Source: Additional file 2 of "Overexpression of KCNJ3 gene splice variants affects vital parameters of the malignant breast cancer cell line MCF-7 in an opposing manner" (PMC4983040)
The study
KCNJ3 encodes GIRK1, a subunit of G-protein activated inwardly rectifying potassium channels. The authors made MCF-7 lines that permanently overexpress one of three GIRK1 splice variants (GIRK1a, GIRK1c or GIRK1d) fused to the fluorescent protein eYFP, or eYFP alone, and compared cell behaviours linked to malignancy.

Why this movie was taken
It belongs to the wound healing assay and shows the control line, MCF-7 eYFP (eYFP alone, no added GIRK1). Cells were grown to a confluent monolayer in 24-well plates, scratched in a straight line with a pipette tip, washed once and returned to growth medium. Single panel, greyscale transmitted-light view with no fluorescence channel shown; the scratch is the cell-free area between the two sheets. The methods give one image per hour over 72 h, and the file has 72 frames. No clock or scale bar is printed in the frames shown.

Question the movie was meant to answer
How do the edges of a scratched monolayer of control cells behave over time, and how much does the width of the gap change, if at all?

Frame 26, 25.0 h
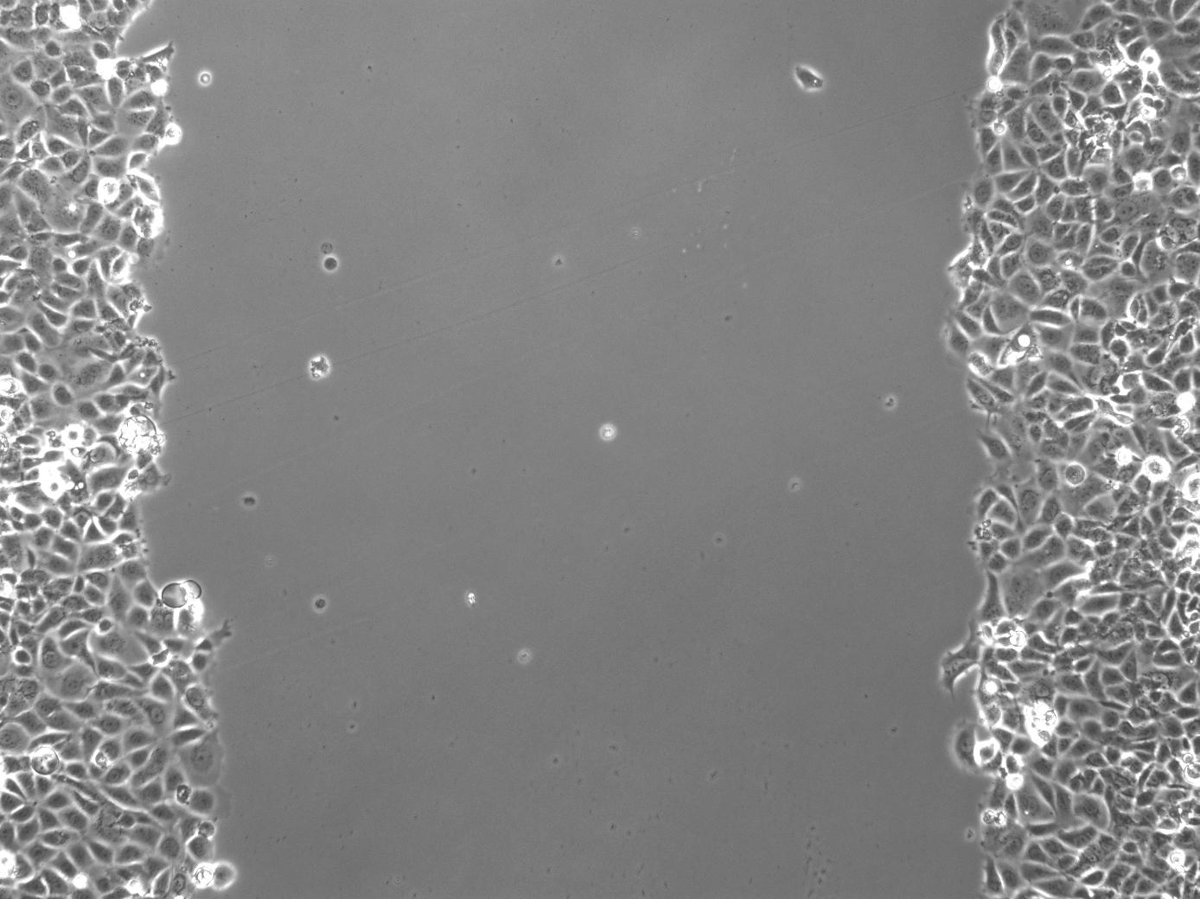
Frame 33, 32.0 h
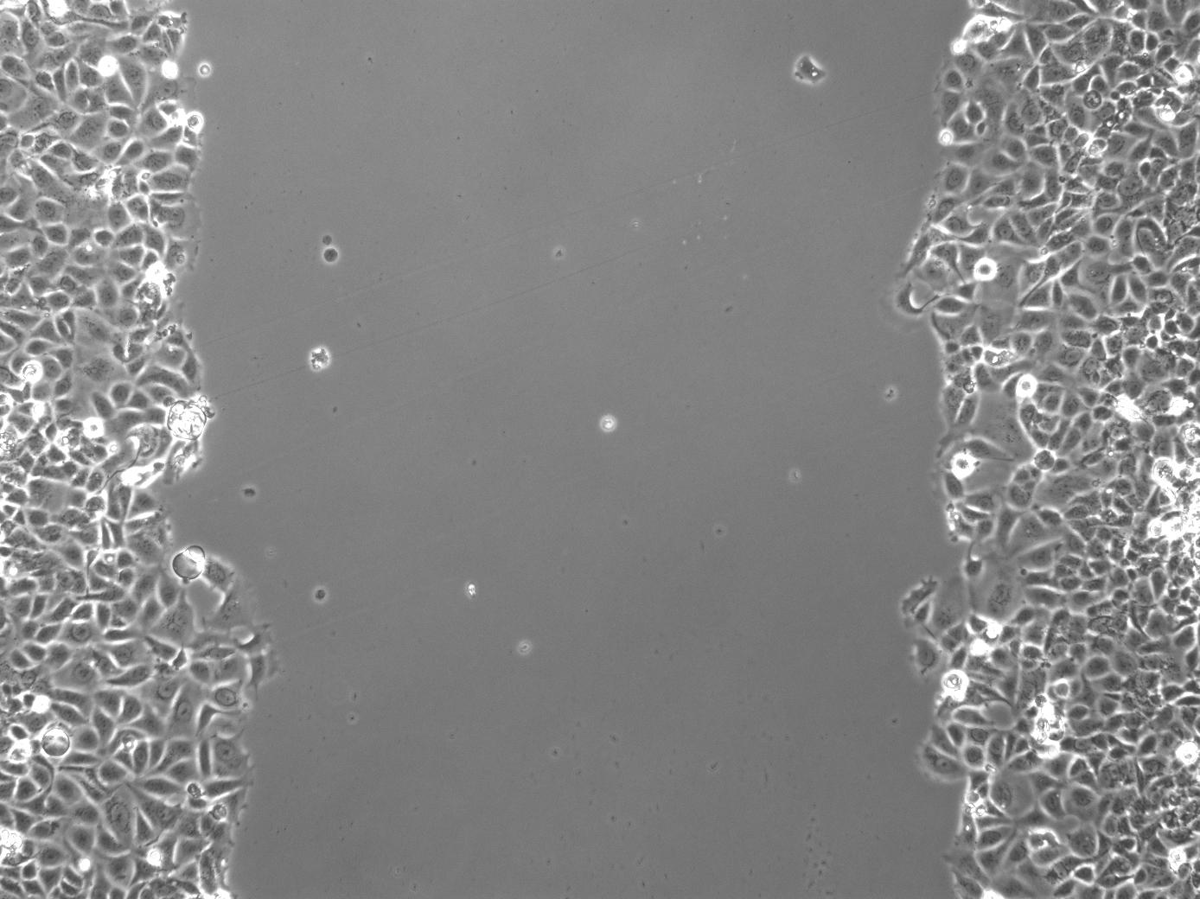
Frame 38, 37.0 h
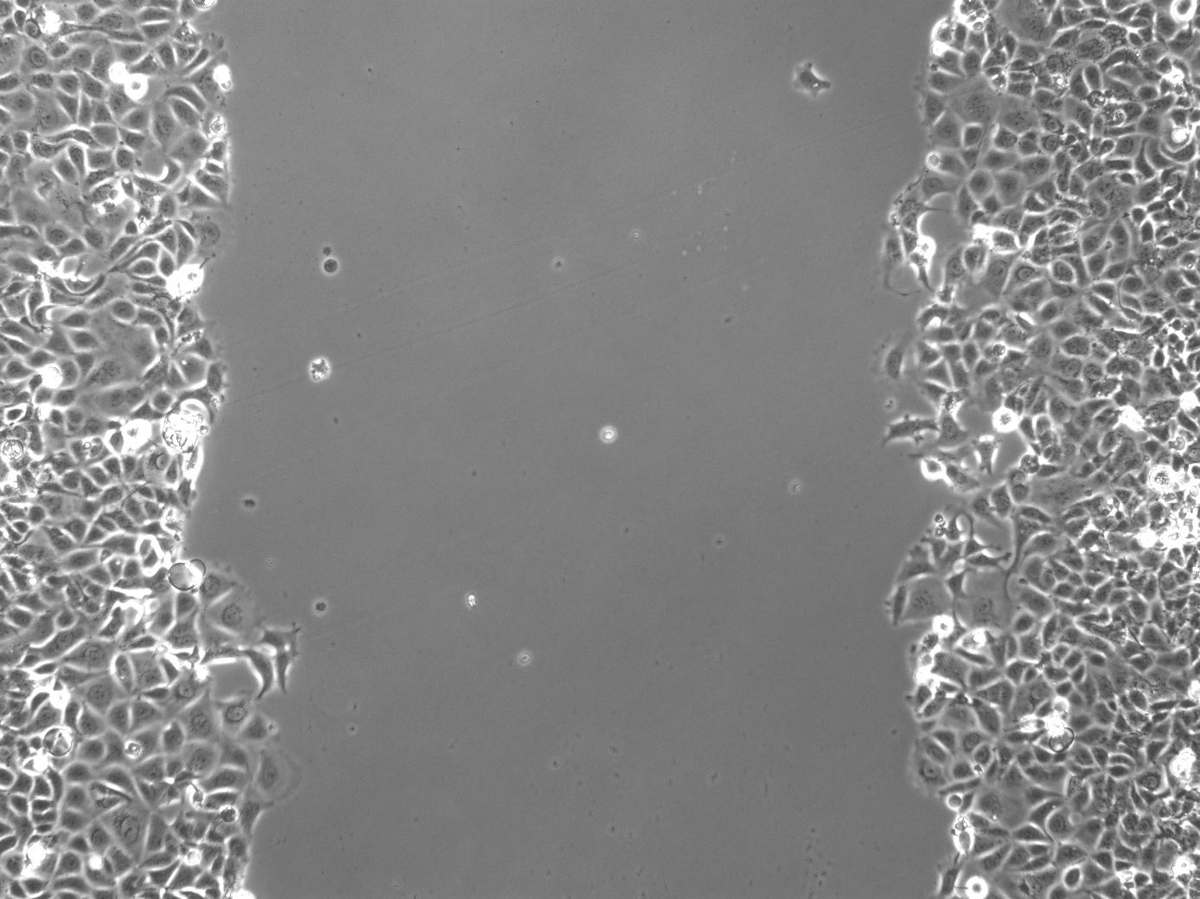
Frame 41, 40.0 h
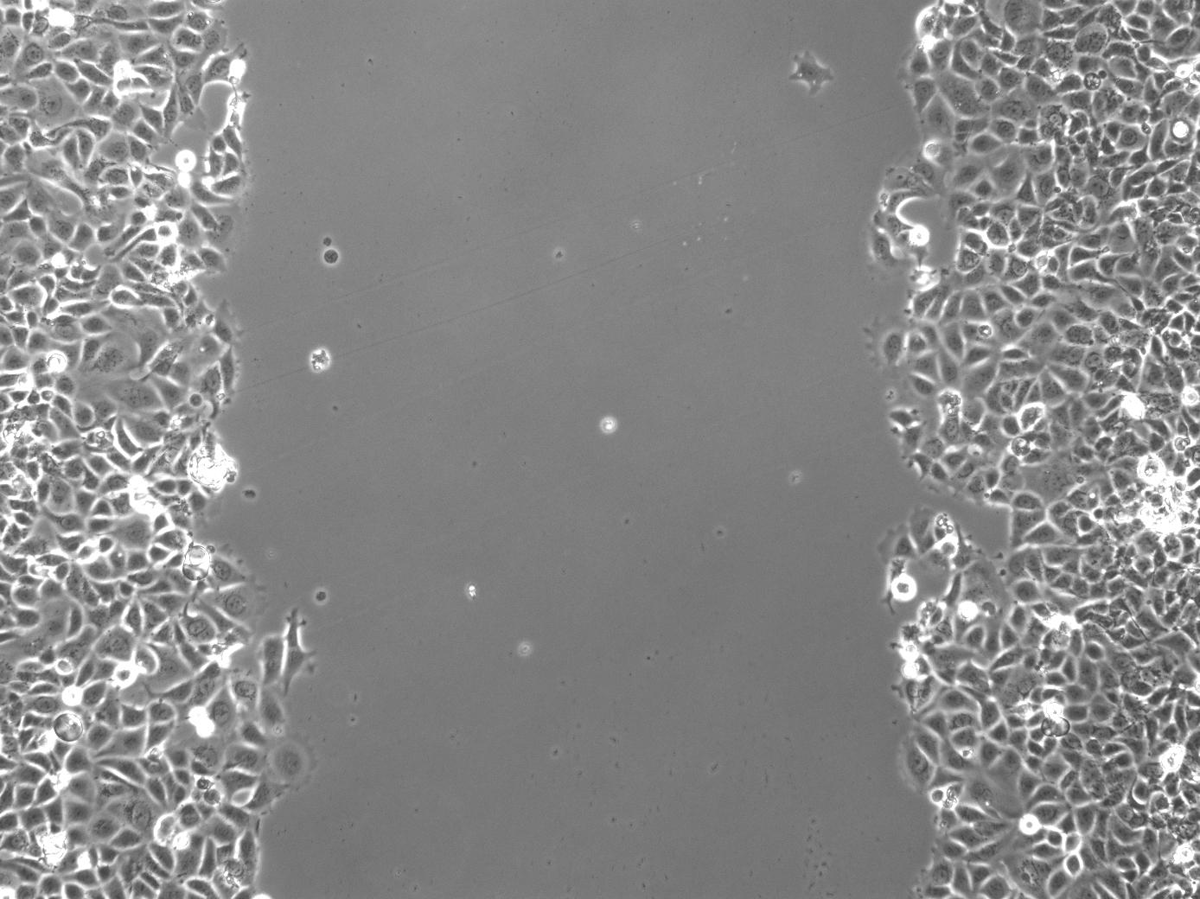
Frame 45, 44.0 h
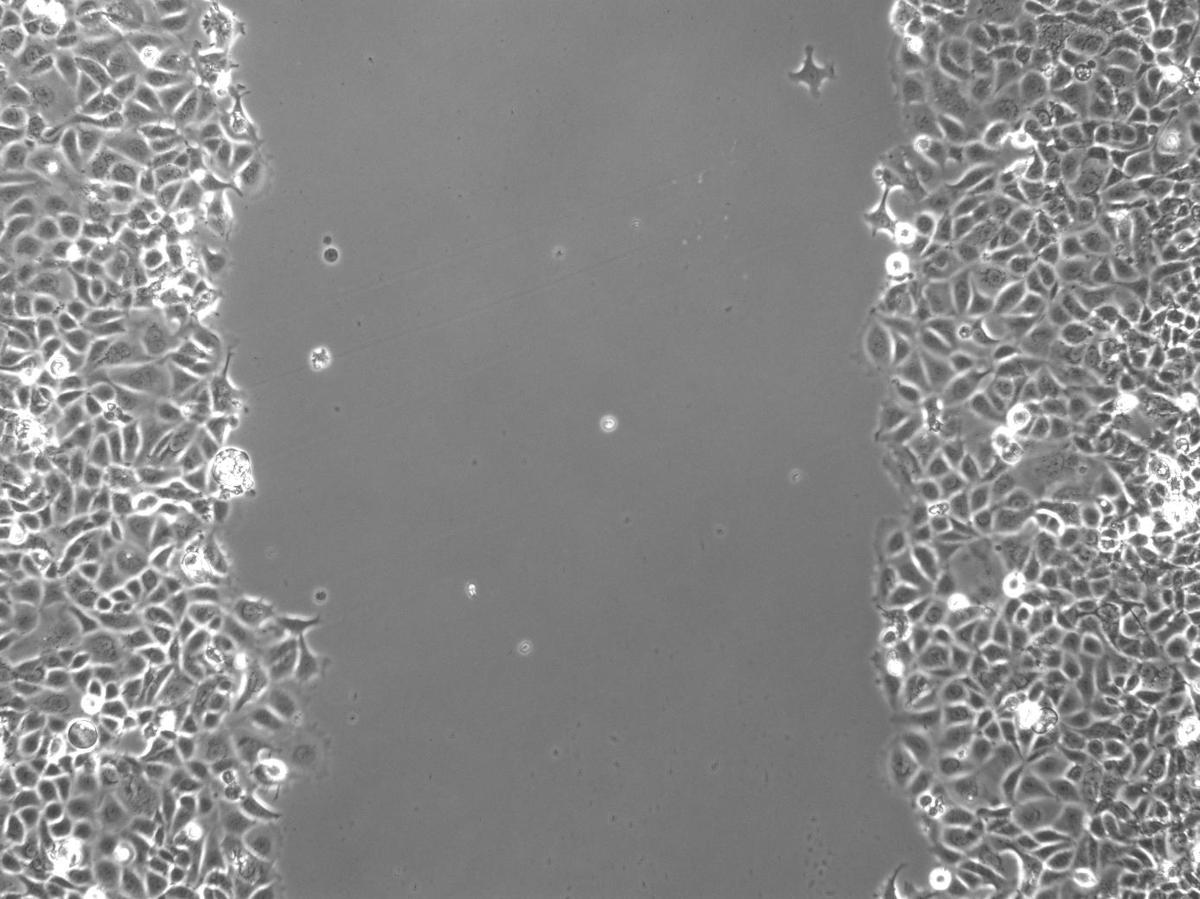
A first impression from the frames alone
The sheet interior seems to move in a pulse (stall, advance, stall) while the front advances almost steadily. Seen: the vacuole-like ball can be followed in nearly every close-up, so it works as a natural tracer. By eye it lies about 10% of the close-up width from the left border at 18-28 h, 12% at 30-37 h, moves to about 27% between 38 and 56 h, then stays at about 25-27% to 71 h. A bright round cell beside it covers a matching distance at 44-52 h and stalls at 54-62 h, though it creeps on slightly afterwards. The front at that level moves on throughout. Inference: followers catch up mainly between the two waves of openings (about 30-42 h and from 60 h). Stalled interior rows could therefore be what stretches the front until it opens, a stick-slip link between depth and edge that the notes do not make. Limits: few tracers, one sheet, hand-read positions, and the tracers may sit on top of the sheet.

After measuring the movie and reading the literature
One vacuole's start-stop motion is not sheet-wide
A bubble-like body inside one healing sheet of breast cancer cells stopped, moved forward and nearly stopped again, but only 30 of 113 tracked patches close to it kept even half its pace during the move, so it cannot stand for the whole interior of the sheet.

Two limits come first. Interior speed could not be compared with opening area, because openings could not be segmented reliably. And there is one field per cell line, so cause and generality are untested.

The first reader followed a vacuole-like ball in the lower left sheet. Its stall, advance and stall are real after correction against fixed debris: 0.13 px/h in frames 24-36, 2.8 in 36-42, 4.75 in 42-50, 3.1 in 50-56, then a slight retreat.

The ball does not represent the interior. Among patches tracked 26-70 px from it, 30 of 113 kept at least half its speed in the three burst windows between frames 42 and 54, and only 2 of 39 did so below it. In the two stall periods, 69 of 104 advanced at 0.8 px/h or more while the ball stood or slipped back. These are patches, not independent cells, and tracking favours slow ones. Against a wholly private motion, 10 of 17 near patches above the ball did move with it at 42-46. The one neighbour followed for the entire interval, a giant flat cell, moved with the ball at 36-42 but almost stopped at 42-50 and advanced in both stalls.

Velocity fields show a real but local speed-up: 1 of 8 blocks, the lower left, rises from 0.8 to 2.9 px/h near frame 39 and falls to 1.4. It ends hours before the ball stops. The rest is the ordinary pattern of a fast edge and slower rows behind, as reported for MCF7 (PMC4831833).

A hole opens immediately ahead of the ball between frames 41 and 42 and closes by about 46. It coincides with the fastest phase, but the ball had already speeded up and kept moving for eight hours or more after closure. A contribution of the tear is an inference from one event.

The proposed stick-slip link is not supported. Lower-left front and interior speeds give r = -0.35, p = 0.33; 0 of 8 control blocks pass the shift null. One of 8 GIRK1d blocks is significantly negative, in the direction of the idea, but 4 of 8 GIRK1a blocks are significantly positive, against it. Tests were not corrected for multiplicity.

The source paper's wound figure (Fig. 5) and text give closure rates only; Figs 7-8 concern separate single-cell assays. Interior waves behind advancing fronts are known (PMC5990758, PMC4109844), but are coherent. What remains is one local event of low interest.

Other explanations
1. Depth-to-edge stick-slip, about 8%. For: the ball stalls (24-36) before or as openings appear at 35-44; in the lower left, fast front layers near 22 and 52 coincide with slow interior, r = -0.35; one GIRK1d block r = -0.70 beyond its null. Against: lower-left p = 0.33; 0 of 8 eYFP blocks pass the null, mean r -0.17; GIRK1a mean +0.55; most near patches were not stalled with the ball; openings occur during interior advance too (frames 36-44). Direct opening-area test missing.

2. Published backward velocity waves, about 10%. For: known in other sheets. Against: period about 2 h in PMC5990758 against one rise and fall over about 25 h; no clear travelling band. Hourly frames cannot resolve 2 h waves.

3. Ball slides over or between cells, about 10%. For: 83 of 113 near patches were slower than half its speed. Against: some upper neighbours and the bright cell travel with it for hours; it stays embedded among deformed cells. Height is not measurable here, so this can combine with the best explanation.

4. Drift or reading error, about 2%. Against: registration and matching template tracks.

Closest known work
PMC4831833 (opened by keyword), nearest by cell line: PIV of expanding MCF7 sheets; edges faster than interiors; speed rises, plateaus and falls; vortices reported for MDCK and not MCF7. Same: gradient and late slowing. Differs: no interior tracer or tear in the passages read.

PMC5990758 (opened by keyword): backward velocity waves, period about 2 h, amplitude 15-30%, cells not significantly mixing. Same: interior slows and speeds behind an advancing front. Differs: periodic and coherent; here one local, slow event with relative motion between neighbours.

PMC4109844 (opened by keyword): backward waves of acceleration, stretching and coordination in wounded normal and tumour sheets, without position switching of tracked patches.

PMC13469578 (abstract only): model of spontaneous holes in monolayers.

Left as new: only the single instance of a tracer moving unlike most of its neighbours beside one closing tear.

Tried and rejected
Opening-area segmentation: marked flat cells and missed open bays; rejected. PIV within 50 px of the ball gave 1.75 px/h while the ball moved 5.1; this reflects slower neighbours and possibly PIV underestimating fast local motion, so PIV amplitudes may be low. Six-hour patch tracks lose many cells near the ball in the burst; the 4-8 h tracks of a check also favour trackable, slower patches, which could lower the 30 of 113. First-draft claim that the giant cell does nearly the opposite narrowed: it is one cell and moved in phase with the ball at 36-42. Claim that the tear begins the jump dropped: the ball had speeded up by 36-42. GIRK1a after frame 50 rejected (match scores down to 0.3, front detection fails). Front at the ball row unreliable at 64-72.

